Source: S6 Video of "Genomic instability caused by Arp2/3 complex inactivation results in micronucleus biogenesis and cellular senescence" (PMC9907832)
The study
The authors use cultured mouse tail fibroblasts (p16Ink4a/Arf-null background) with a floxed Arpc2 gene and tamoxifen-inducible CreER. Adding 4-OHT deletes Arpc2, which encodes a core subunit of the actin-nucleating Arp2/3 complex (iKO cells); DMSO-treated cells are the control (Flox). They ask how loss of the complex affects the genome and the cell cycle.

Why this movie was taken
It is one of a set of live recordings following chromatin in single Flox or iKO cells. This one shows an iKO cell. The cells were transfected with H2B-GFP, a tagged histone that marks chromatin (shown in grey). There is a single panel, imaged by widefield epifluorescence with a 20x objective, one frame every 12 min, during days 1-2 of 4-OHT treatment, when Arp2/3 levels are falling. The file has 23 frames, so about 4.4 h if every time point was kept. No clock or scale bar is visible in the frames seen; the top left corner is a blank black box.

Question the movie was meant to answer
How do the shape, position and arrangement of the chromatin change over time in a cell losing the Arp2/3 complex?

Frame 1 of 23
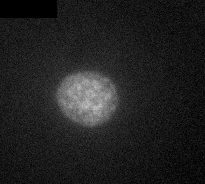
The fibroblast holds its genome in a single interphase nucleus. H2B-GFP, built into nucleosomes along the DNA, fills a smooth, nearly round outline, and its mottled texture shows loosely packed regions beside denser patches. Some of these patches may be chromocentres, the clustered pericentromeric heterochromatin typical of mouse cells, though widefield blur at 20x prevents a firm assignment. No separate chromosomes are resolved, so the cell has not visibly entered mitosis; late G2 remains possible, because H2B alone does not report cell-cycle stage. No chromatin body lies outside the nucleus, so there is no detectable micronucleus at the start.

The cytoplasm, actin and microtubules are unlabelled. In other cells, Arp2/3 nucleates branched actin filaments that drive lamellipodia and help shape the cortex, and branched actin also contributes to DNA repair in the nucleus and to spindle function in mitosis. Cre has been activated in this cell to delete Arpc2, but existing complex has to decay or be diluted, so some Arp2/3 activity probably remains. The cell's p16Ink4a/Arf-null background weakens the p16–Rb and Arf–p53 brakes, which favours continued cycling. The recording tests whether the chromatin stays intact and, if the cell divides, whether it condenses, aligns and segregates completely into two daughter nuclei.

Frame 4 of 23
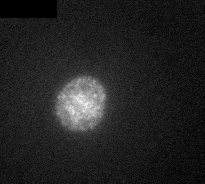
The chromatin is probably beginning to condense for mitosis, consistent with early prophase. For about the first 24 min the nucleus mainly changes shape, its long axis shifting with little loss of area, which could reflect rotation or changing cytoskeletal forces. In the last 12 min its projected area falls by roughly a sixth, H2B-GFP brightens, and the mottling sharpens into coarse, short strands and clumps with darker gaps between them. In other mammalian cells, Cdk1–cyclin B and condensin compact chromatin this way before the envelope breaks down.

The nucleus may also be growing thicker as the cell rounds up, stacking more chromatin in the widefield light path; a focus shift could sharpen the texture too. Early apoptotic shrinkage is less likely, since the outline stays even and no fragments appear, but is not excluded. The chromatin remains one rounded mass with no separate body, so no damage or effect of Arp2/3 loss is evident yet.

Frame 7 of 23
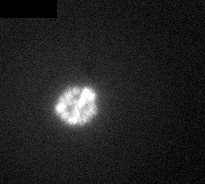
The cell has entered mitosis, but its chromosomes have not segregated into two daughter sets. Within 12 min of the prophase-like stage, the chromatin collapsed into dense, uneven clumps, one clearly apart from the rest, so the nuclear envelope had probably broken down. This strengthens the prophase reading. Over the next 24 min the clumps drew back together into one rounded mass with bright patches and dimmer gaps, covering just over half the starting nuclear area. Rejoining argues against apoptotic fragmentation.

Spindle microtubules probably moved the clumps, perhaps through uneven kinetochore attachments or extra poles, but neither is labelled. The rounder, more even mass is best read as prometaphase chromosomes, perhaps seen along the spindle axis. A return to a single interphase nucleus is unlikely so far, because the chromatin stays about as bright and compact after regathering as it was at the collapse. No clear metaphase plate or anaphase appears, though 12-min sampling could miss a brief stage. Falling Arp2/3 might contribute by altering actin around the spindle, since Arp2/3 inhibitors disturb spindle formation and chromosome congression in cultured cells (PMC6520610), but one cell cannot establish that.

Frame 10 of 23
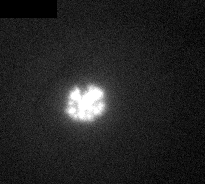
The chromosomes are still in mitosis and have not separated, now about 60 min after their collapse. Over this interval the chromatin stays a single mass, slightly smaller and brighter, while its interior keeps rearranging. Dense patches sit mainly at the rim around a dimmer centre after 12 min, clefts divide the mass into sectors by 24 min, and by 36 min dense chromatin fills the centre and reaches outward in arms on either side of a deep notch. This growing compaction is further evidence against early decondensation.

Spindle microtubules are probably still pulling on the chromosomes, with the spindle checkpoint delaying anaphase. The delay looks real: in two companion recordings of Flox cells, the chromosomes formed a bar-shaped plate and separated 24–36 min after first appearing condensed, if sampled at the same interval. The branched arrangement could be chromosomes lining up between three or more poles, with the notch facing one pole. A tilted or crowded two-pole prometaphase could look similar, and saturated signal hides detail in the densest parts. No lagging chromosome or separate fragment is visible, and a link to Arp2/3 loss remains untested here.

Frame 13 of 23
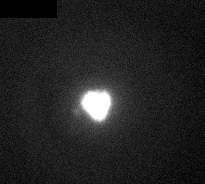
The chromosomes are drawn into a much tighter mass but still have not separated, about 96 min after their collapse. Over the first 24 min the sectors merge and the notch fills, leaving four blunt corners; in the last 12 min the chromatin pulls into a smooth-edged, roughly three-cornered body, covering about 70% of its area at the start of this interval. Spindle microtubules have probably gathered the chromosomes into a more complete, metaphase-like alignment, seen tilted or end-on. The three corners also suit a multipolar spindle, but saturated H2B-GFP hides any internal arrangement. Prolonged arrest with hypercondensation, or early mitotic death, could give a similar compact shape, although the mass has not broken up.

A faint, blurred spot now lies just outside the mass. It may be a chromosome or fragment left off the spindle, which could later form a micronucleus, but it is too dim and newly visible to identify. Any role for Arp2/3 loss remains open.

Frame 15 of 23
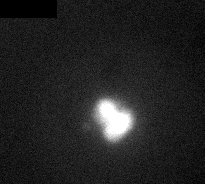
The chromosomes are now spreading out of their compact mass into three lobes, but they remain joined about 120 min after their collapse. The corners first extend into a broader triangle within 12 min. By 24 min one lobe stands out behind a deep notch, with a shallower indentation on the opposite side, and the chromatin covers about 40% more area than at its tightest. This strengthens the case for a spindle with three poles, which would hold chromosomes in a Y-shaped plate or begin pulling them apart in an abnormal anaphase. A tilted two-pole anaphase with poorly separated chromatin, or mitotic exit without segregation, could look similar. The softer edges may mean early decondensation, but focus drift could also produce them.

The faint spot stays beside the chromosomes. In the last 12 min both jump together by about a third of the starting nuclear diameter; a stage shift would carry everything alike, so this step alone does not prove that the spot belongs to the cell. Its persistence makes a stray chromosome or fragment more plausible, but it remains unidentified and no micronucleus can be claimed.

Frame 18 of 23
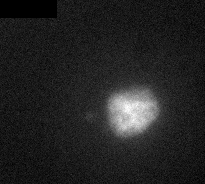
The cell is leaving mitosis without visibly separating its chromosomes, and their chromatin is decondensing into one large, irregular nucleus about 156 min after the collapse. In the first 12 min dimmer chromatin fills the deep notch between the lobes; by 24 min H2B-GFP has dimmed sharply and mottling returns, and by 36 min the lobes have merged into a blunt-cornered body about one and a half times the starting area. Falling Cdk1 activity probably lets the chromatin loosen, a nuclear envelope re-form around it and nuclear import swell it. The dimming is chromatin spreading out, not loss: the nucleus carries all of the H2B-GFP signal measured before mitosis, whereas each daughter in two Flox recordings received a little under half. The replicated genome has therefore probably stayed in this one place.

The merging favours mitotic exit without segregation over the three-way anaphase I considered earlier, although a three-pole spindle remains possible. Checkpoint slippage, in which cells leave mitosis without proper segregation (PMC7098889), or a brief, failed anaphase would both fit, and two daughter nuclei lying on top of each other cannot be excluded. The faint spot stays outside as the main nucleus shifts away, strengthening its case as a micronucleus candidate, but it is still too dim to identify.

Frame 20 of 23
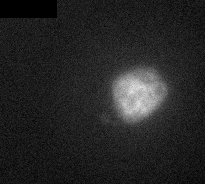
The cell is settling back into interphase with its chromatin in one large nucleus, and no separate daughter nucleus has emerged about 180 min after the collapse. The chromatin keeps decondensing: H2B-GFP dims further while the projected area grows by roughly a sixth, more slowly than before. Total H2B-GFP holds steady, so the dimming is still dilution over a larger area. Nuclear import probably drives part of this swelling, and flattening as the cell respreads could spread the chromatin too.

The nucleus is still uneven. The dimmer chromatin that filled the old notch has widened into a broad sector against the brighter part, with a V-shaped boundary. This sector may be a thinner lobe of one misshapen nucleus, or part of a second nucleus overlapping the first, so failed segregation is favoured but not proven.

The faint spot does not join the nucleus. It moves a different way from the nucleus, and the gap between them narrows, yet it stays nearby; that is hard to explain by a stage shift and supports its belonging to this cell. The body is dim but clearly above background, and holds only about half a percent of the nuclear H2B-GFP. An average chromosome in a diploid mouse cell would hold about 2.5%, so a fragment or small chromosome in a micronucleus is possible, with ploidy and focus uncertain.

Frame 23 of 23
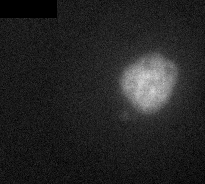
The cell ends the recording in interphase with one large nucleus and no visible daughter, about 216 min after its chromosomes collapsed. Decondensation is nearly levelling off: the nucleus grows by only about a tenth over 36 min and H2B-GFP dims slightly. Chromatin across the old notch blends into the rest, leaving a small dim patch at the rim. This smoothing favours one misshapen nucleus over two overlapping ones. The nucleus ends with about 110% of the H2B-GFP signal it had before mitosis, where a single daughter should hold about half, so mitotic exit without segregation is well supported. Its DNA is then probably tetraploid if the cell began diploid, though H2B-GFP is only a proxy for DNA content.

The faint body keeps to the same side of the nucleus as both move, and its signal does not change measurably. Its persistence into interphase fits a micronucleus holding a stray chromosome or fragment, but an envelope, a centromere or DNA damage would need separate markers.

Falling Arp2/3 could have disturbed the spindle, or chromosomes may already have been damaged or unattached. Comparison with many Flox cells is needed to tell whether losing the complex caused this outcome.

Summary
This fibroblast entered mitosis, held its chromosomes condensed for about two hours, then returned to interphase with one large nucleus and no visible daughter. H2B-GFP reports only chromatin, so spindle, envelope and actin events are inferred. At 0 min the chromatin filled a smooth interphase nucleus. By 36 min it was shrinking and coarsening, probably in prophase, and at about 48 min it collapsed into dense clumps, which regathered by 72 min. Through 108 min the chromosomes kept rearranging, probably pulled by microtubules while the spindle checkpoint delayed anaphase. They packed into a three-cornered mass at 144 min and spread into joined lobes by 168 min. From about 180 min the lobes merged and decondensed, probably as Cdk1 activity fell and an envelope re-formed. By 264 min the nucleus had regained roughly its starting size and held about 110% of its starting H2B-GFP signal. A faint body appeared beside the chromosomes at 144 min and stayed near the nucleus, a possible micronucleus.

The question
The movie answers the descriptive question largely. The chromatin goes from a round, mottled nucleus (frame 1) to clumped chromosomes (frame 7), a compact three-cornered mass (frame 13), and one decondensing, irregular nucleus (frames 18 and 23). It ends about one nuclear diameter from where it began; the largest single step (frames 14 to 15) could be a stage shift. No frame shows two separated daughter sets, and a faint extranuclear body is visible from frame 13 onward. In two companion Flox recordings the chromosomes formed a bar-shaped plate, separated 24–36 min after first appearing condensed (if sampled at the same interval), and left each daughter a little under half the signal. The full signal here makes a lost or out-of-view daughter unlikely; a brief failed anaphase or two nuclei lying on top of each other are not excluded. The micronucleus is only a candidate. One iKO cell cannot show that falling Arp2/3 caused any of this, although Arp2/3 inhibition disturbs congression and gives micronuclei in other cultured cells (PMC6520610).

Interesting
1. The final nucleus matches the starting one in projected area and total H2B-GFP (frames 1 and 23). The replicated genome probably stayed together, giving a tetraploid cell if it began diploid. I am fairly confident; overlapping nuclei would give the same total. Unsaturated z-stacks, DNA content and centrosome counts would test it.

2. The condensed chromosomes formed three corners, then three lobes (frames 13 and 15). This could mean a three-pole spindle, although a tilted two-pole spindle also fits. Confidence is low. Live tubulin and centrosome markers, imaged every 1–2 min in Flox and iKO cells, would separate these.

3. The faint body appeared before decondensation and never visibly joined the nucleus. It could be a chromosome or fragment excluded during mitosis rather than a bud from the interphase nucleus. It carries only about half a percent of the nuclear signal, below the 2.5% expected of an average chromosome in a diploid mouse cell, which leans toward a fragment or a small chromosome. I am moderately sure it belongs to this cell, and unsure of its identity. Lamin, centromere and γH2AX staining after tracking would distinguish a whole chromosome from a damaged fragment.

